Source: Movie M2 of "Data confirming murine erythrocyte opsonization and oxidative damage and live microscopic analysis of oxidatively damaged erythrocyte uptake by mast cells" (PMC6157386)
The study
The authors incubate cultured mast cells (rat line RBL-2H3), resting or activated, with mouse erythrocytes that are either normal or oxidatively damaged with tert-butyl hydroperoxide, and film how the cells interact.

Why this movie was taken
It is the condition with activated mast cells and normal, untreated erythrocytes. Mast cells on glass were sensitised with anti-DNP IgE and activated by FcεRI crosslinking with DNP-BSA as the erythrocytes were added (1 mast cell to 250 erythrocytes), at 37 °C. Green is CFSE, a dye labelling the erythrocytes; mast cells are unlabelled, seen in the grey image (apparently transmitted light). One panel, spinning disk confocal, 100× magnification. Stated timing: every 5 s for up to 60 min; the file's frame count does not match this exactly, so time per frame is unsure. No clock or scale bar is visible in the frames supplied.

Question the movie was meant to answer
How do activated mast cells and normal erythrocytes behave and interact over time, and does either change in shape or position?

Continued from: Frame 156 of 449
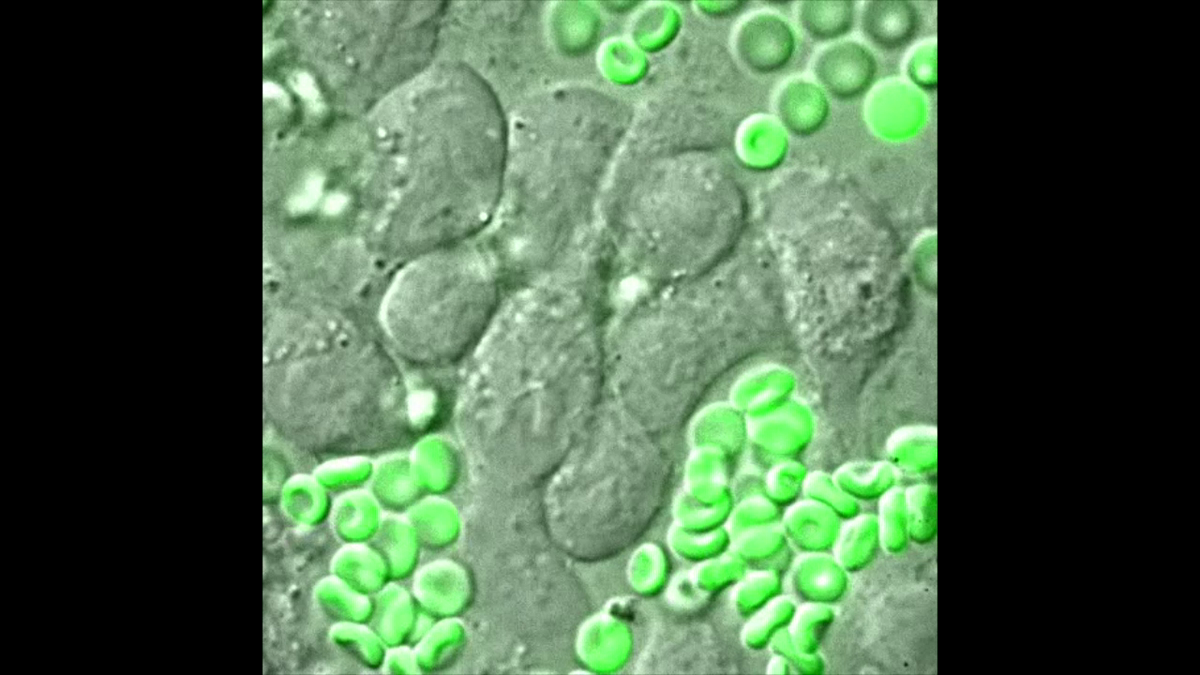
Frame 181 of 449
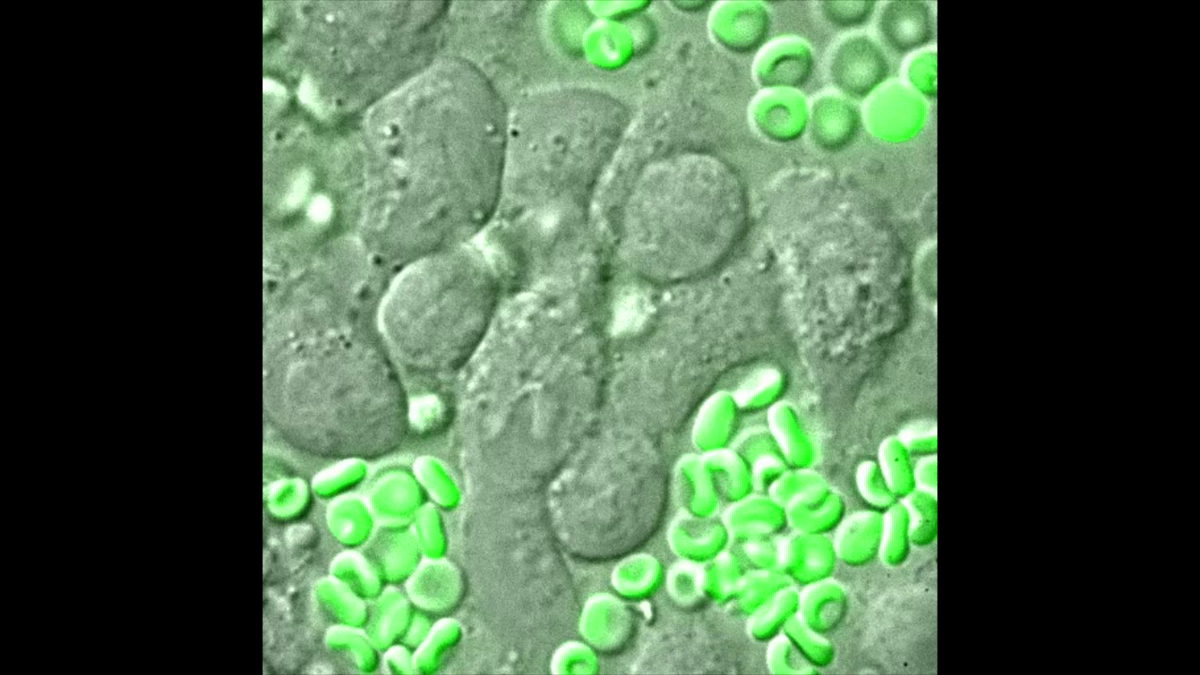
The mast cells keep reshaping their surfaces without moving off. The central rounded mast cell gathers into a nearly circular body with a clear margin on all sides, probably through cortical actomyosin tension, although a slight focus change could sharpen that edge. A refractile patch grows where the small rounded cell meets its upper neighbours; it could be an actin-driven ruffle or another erythrocyte lying above them. The refractile body below the central cell broadens, but it has been in that cleft since the beginning, when it looked like a blurred, dimpled disc. It is therefore probably an erythrocyte perched above the optical section rather than a mast cell fold.

The small cell's lower strand widens and narrows again. Its knob keeps its place, with an angular, lobed outline and faint CFSE flecks, which supports the echinocyte being held there. Engulfment is not shown.

Meanwhile the erythrocytes regroup freely. Beside the curved mast cell edge, stacked discs turn on edge and fan apart, so their stacking is loose and reversible. The uppermost discs also separate but remain smooth.

At the base of this cluster, one cell briefly presents a clear star outline and its neighbour also looks angular. This restores support for crenation in a few cells, which their smoother profiles had probably hidden through tilt.

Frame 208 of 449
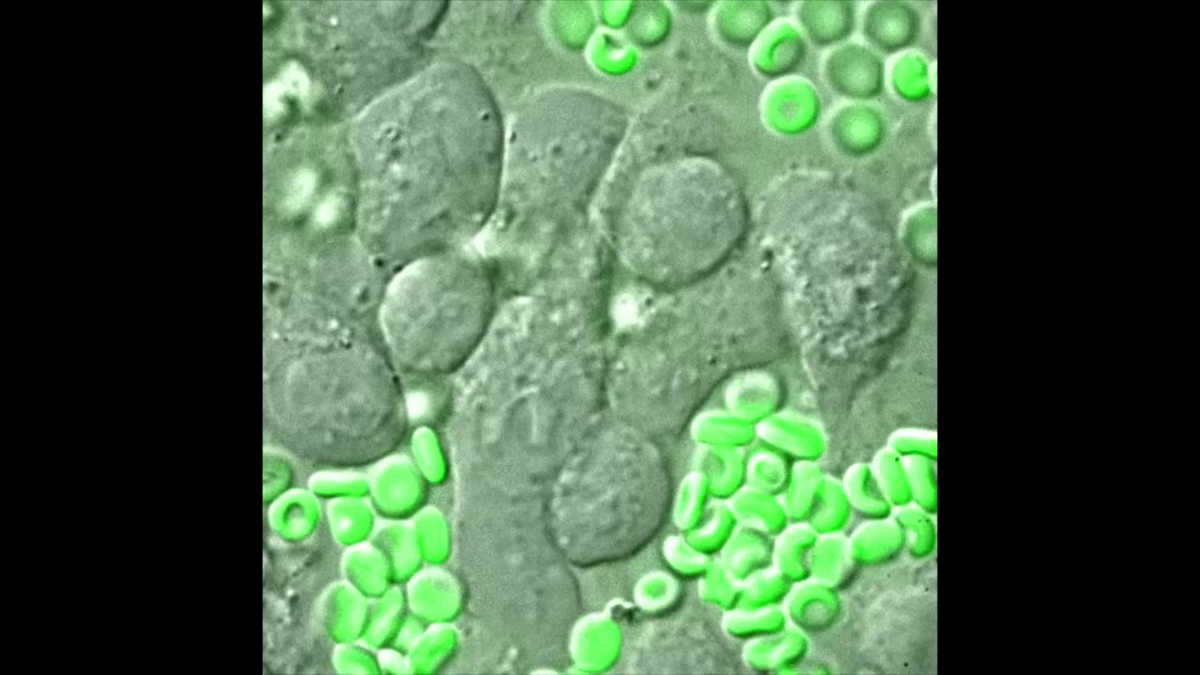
A second erythrocyte in the upper group lyses. It is the large, evenly bright cell without a dimple that had stayed beside the first one to burst, so it had probably been swollen for a long time. At rupture CFSE briefly spreads into the medium around its neighbours, the cell contracts slightly, and within two or three frames only a thin circular ghost is left, which then fades. Labelled cytosol, mostly haemoglobin, escaping through a torn membrane explains all of this; drift out of focus does not. No mast cell body visibly touches it, so spontaneous or light-induced lysis is as plausible as a secreted factor.

Another erythrocyte, below the lower rounded mast cell, loses its dimple and becomes uniformly bright, perhaps swelling too, though tilt could explain it.

The mast cells stay anchored. The refractile patch beside the small rounded cell shrinks, as a ruffle might, while the body below the central cell only changes shape in its cleft, as a perched erythrocyte would. An edge-on erythrocyte returns beneath the small cell's knob but stays intact. In the large cluster, most discs rotate and rearrange freely, while the knobbly outlines reappearing at its base again support local crenation.

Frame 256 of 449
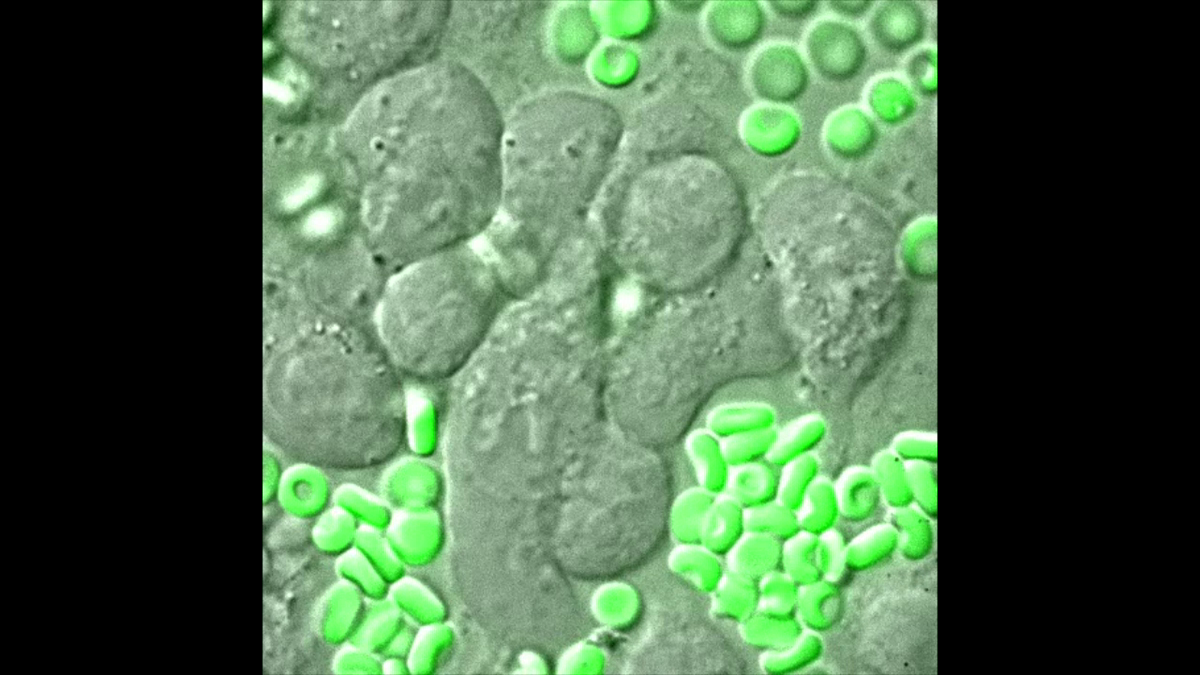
The small rounded mast cell now holds a longer contact with one erythrocyte. The edge-on disc beneath its knob comes up against it end-on early and stays there as the cluster below pulls away, leaving it standing alone. That favours weak adhesion or tethering over chance contact, though it could be wedged between the neighbouring mast cells; it remains smooth and bright, with no sign of uptake.

Above that cell, the refractile fold swells into a broad, rounded lobe, then contracts to a compact bright fold, fitting cycles of actin-driven protrusion. The lower rounded mast cell loses its sharp, raised margin and blends with its neighbour, probably by flattening.

I correct my earlier suggestion: the erythrocyte suspected of swelling below that cell turns narrow in profile, so tilt explained its bright face. One disc leaves the large cluster and rejoins it intact, so cohesion there is loose. Star outlines persist at its base, and no further lysis is evident.

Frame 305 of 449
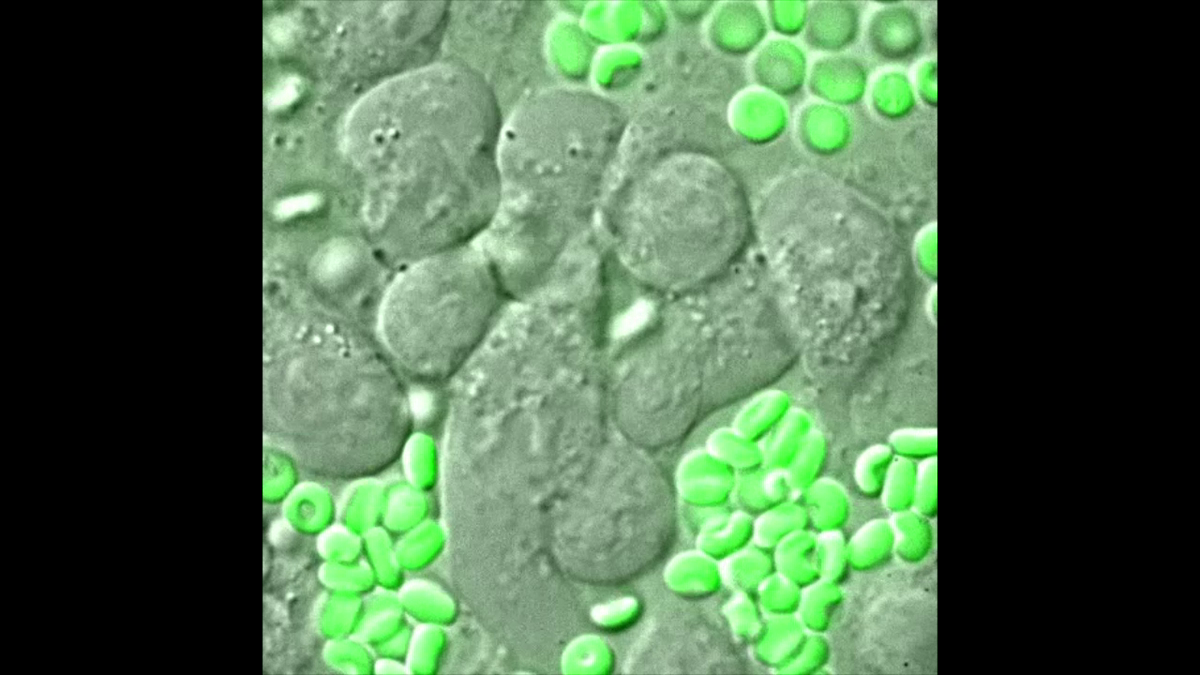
The contact between the small rounded mast cell and its erythrocyte loosens without damage. The edge-on disc moves away from the knob by about half its length and ends against the returning cluster, smooth and bright, while the knob rounds into a compact refractile body. This weakens my reading of tethering to a normal erythrocyte; the knob itself is still probably the echinocyte.

Two erythrocytes resting above the mast cells on the other side of the small rounded cell behave differently from each other. One stays a flat slab, while its partner separates, shifts closer to the small cell and becomes a blurred, rounded body without a dimple. It may be rounding up toward a sphere, although face-on tilt out of focus could contribute.

The mast cell surfaces keep turning over: the bright fold above the small cell disperses into bumps, and the large upper cell gains a crease along its flank. The curved edge facing the large cluster straightens as its hollow fills, probably through a spreading lamella. The erythrocyte lodged in the cleft below the central mast cell tumbles from blob to cup to flat slab.

In the large cluster, discs line up in a short stack, then overlap. A free disc touches the cluster and leaves unharmed. One disc there pales beneath its neighbours, probably by leaving focus, so it is not evidence of lysis. Star outlines persist at the base.

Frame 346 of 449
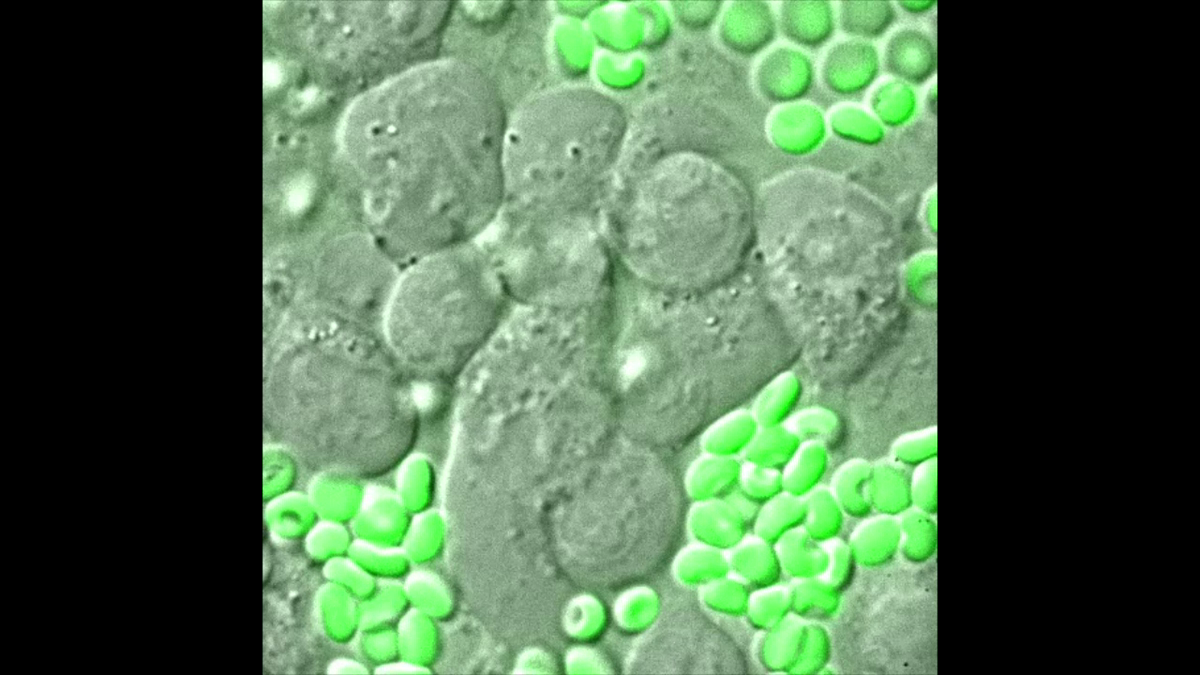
An erythrocyte resting on the mast cells beside the small rounded cell probably lyses. It had earlier been one of two dimpled or slab-like discs lying above the optical section, so its identity is fairly secure even though it carries almost no CFSE signal. It stays round and refractile for most of the interval, broadens slightly, then loses all contrast from one frame to the next without moving. Sudden loss of refractility is expected when haemoglobin escapes from a swollen cell. Floating away is less likely, because neither displacement nor gradual blurring is seen, but no CFSE release confirms rupture. The faint circular outline left there was visible before the body arrived, so it belongs to the mast cell surface and is not the ghost. The other erythrocyte nearby survives, so resting on activated mast cells is not enough to destroy a cell.

The edge-on erythrocyte near the knob swivels, briefly shows a cup face and moves farther away intact, while the knob stays with its mast cell. This further weakens tethering.

The large upper mast cell smooths out its flank crease, and bumps above the small cell regather into a rounded lobe, so actin-driven reshaping probably continues. In the large cluster, discs still turn freely; star outlines at its base fade late, perhaps through tilt.

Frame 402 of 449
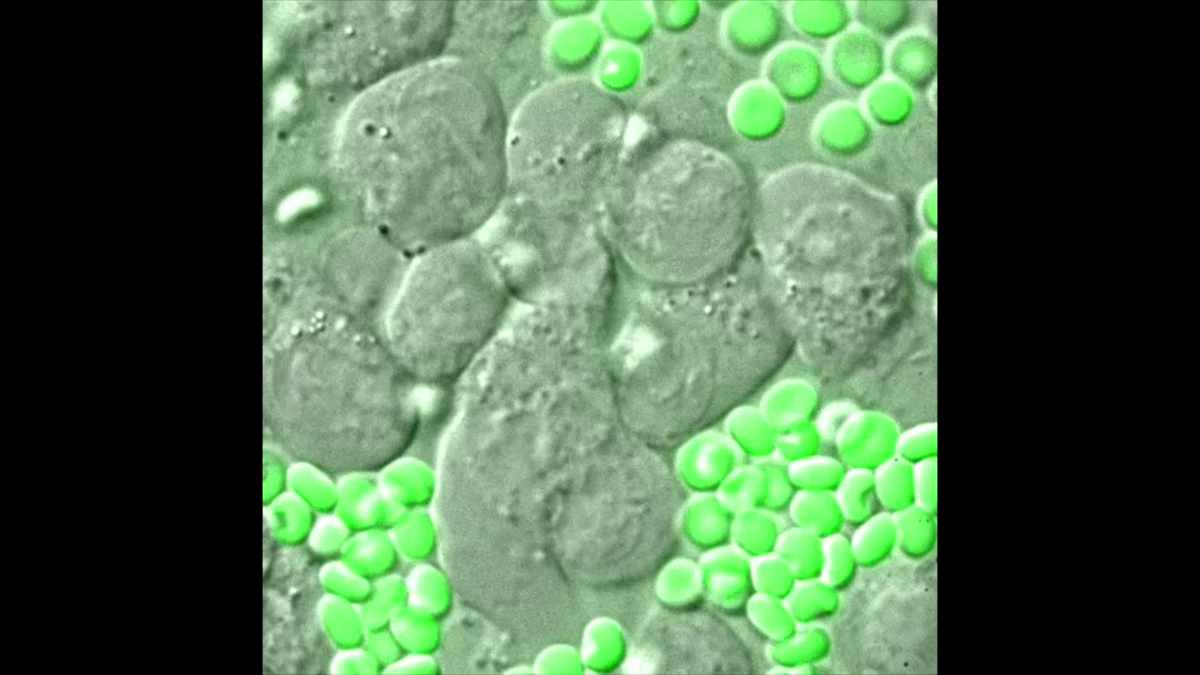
The mast cells keep reshaping their surfaces in place, while intact erythrocytes drift past and regroup. One disc near the lower rounded mast cell tumbles from face-on through cup to edge-on, reaches the base of the large cluster about midway and ends there as a smooth, bright disc. It leaves the mast cell unharmed, again fitting weak contact and passive movement.

The faint circular outline beside the small rounded cell persists, empty and still, after the refractile body vanished, as expected of mast cell surface. The vanished body does not return, so lysis remains its best explanation, while the slab-shaped erythrocyte near it stays refractile. A rounded lobe on the opposite side of the small cell holds a pale patch that shifts and fades, either a ruffle or a cell above it.

The body lodged below the central cell becomes jagged, perhaps as the erythrocyte there crenates or tilts. A blurred patch wanders over the central cell's upper neighbour, where the surface seemed to roughen, and late on sharpens into a refractile wedge in the cleft between the two. An erythrocyte rolling over the mast cells would behave this way, more readily than a ruffle that moves from place to place.

Several upper erythrocytes turn face-on with little dimple, but one still showed a cup on the way, so swelling is unproven for them. No new lysis is evident.

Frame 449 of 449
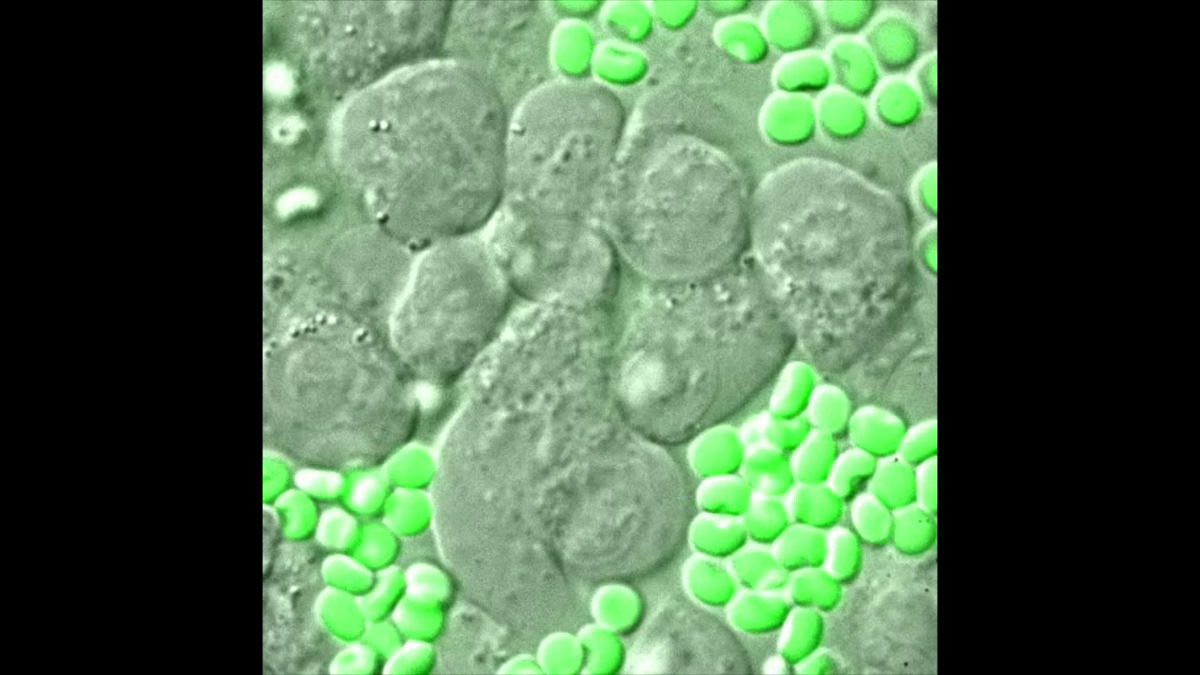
The activated mast cells end the movie still anchored and still reworking their surfaces, with most normal erythrocytes intact around them. The refractile wedge between the central cell and its upper neighbour slides out of the cleft early and resolves into a dimpled, CFSE-labelled erythrocyte that joins the upper group. It had been resting on the mast cells and was neither bound firmly nor damaged.

The jagged body below the central cell stays in its cleft until the last few frames, then appears as a smooth, blurred spot over the neighbouring mast cell, leaving the cleft clear. This movement confirms a separate body, almost certainly an erythrocyte, that had lodged there without being engulfed.

One disc leaves the large cluster, shows a ring-like dimple on the way and joins the erythrocytes below the lower rounded mast cell intact. Several upper erythrocytes tilt to reveal dimples or cups, so not every cell has swollen. In the large cluster, however, cells no longer present the thin, rod-like profiles seen earlier; their narrowest profiles are about a third wider than at the start, as expected if many are becoming plumper.

The small rounded cell keeps its knob, probably the echinocyte. Overall, contacts with normal erythrocytes were mostly weak and reversible, with no clear engulfment, two clear lyses away from mast cells and one probable lysis on top of them, all of uncertain cause.

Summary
Crosslinked FcεRI drives actin rearrangement and ruffling in RBL-2H3 cells (PMC4307361), whereas erythrocytes move passively and keep their shape through a spectrin-actin skeleton. Every fifth frame of the file repeats, so its 449 frames hold about 359 distinct images: roughly 30 min at the stated 5 s, or 60 min if the true interval was 10 s. Mast cells stayed anchored while ruffles came and went. The small rounded cell repeatedly extended and retracted a process against an echinocyte, which probably remained there as its refractile knob. Around frames 106-256 the elongated cell's lower sheet broadened, and by frame 449 the mast cell edge facing the large cluster had gone from concave to convex. One normal erythrocyte met the process near frame 120 and left intact by frame 156. Two undimpled, evenly bright erythrocytes in the upper group lysed, at frames 78-79 and 188-190, leaving ghosts. A third, rounded and resting on mast cells, vanished at frames 334-335 and probably lysed. Other erythrocytes slid off mast cells intact (frames 138-156 and 402-412). By the end many erythrocytes looked plumper, and few were thin in profile.

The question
The movie answers partly. Activated mast cells reshape and spread but do not migrate appreciably (frames 1, 130, 256, 449). Erythrocytes regroup mainly beside them; several also rest on top, where they look like refractile folds because they lie above the optical section. Contacts are mostly reversible. I saw no clear engulfment and no widespread lysis, but lysis did occur, twice away from visible mast cell bodies. Erythrocyte shape changes: a few were crenated, and the narrowest profiles in the lower clusters grew by about a third while cell length changed little, though crowding and orientation add error. Whether activation caused any of this cannot be judged without resting mast cells and erythrocytes alone. Degranulation is not shown. The movie's identity rests on its caption; in the companion movie captioned as activated mast cells with damaged erythrocytes, many discs keep their dimples to the end, so a mix-up remains possible.

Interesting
First, erythrocytes may swell and then burst: both clearly lysed cells had lost their dimples beforehand, and the population thickens late. Rounding up before sudden haemoglobin loss is known from electroporated erythrocytes (PMC10097772). Light acting on CFSE, the medium, glass or mast cell products could each be responsible. Confidence is high for the two lyses, moderate for thickening and low for any cause. Volume imaging of erythrocytes alone, with resting mast cells, with activated supernatant, and at lower light dose would test it.

Second, the spreading mast cells and the erythrocyte clusters share a changing border, with the mast cell edge concave at frame 256 and convex at frame 449. The mast cells may push loosely packed erythrocytes aside without binding them. Confidence is moderate for spreading and low for pushing. A mast cell membrane dye, an Arp2/3 inhibitor and gentle flow could separate spreading, pushing and adhesion.

Third, the small rounded cell probably kept contact with the one echinocyte throughout, while normal erythrocytes came and went. Abnormal shape or exposed phosphatidylserine might favour adhesion, but chance, wedging between cells and sticking to glass remain possible. Confidence is low. Annexin V, mast cell membrane labelling and counts of contacts with induced echinocytes would test it.

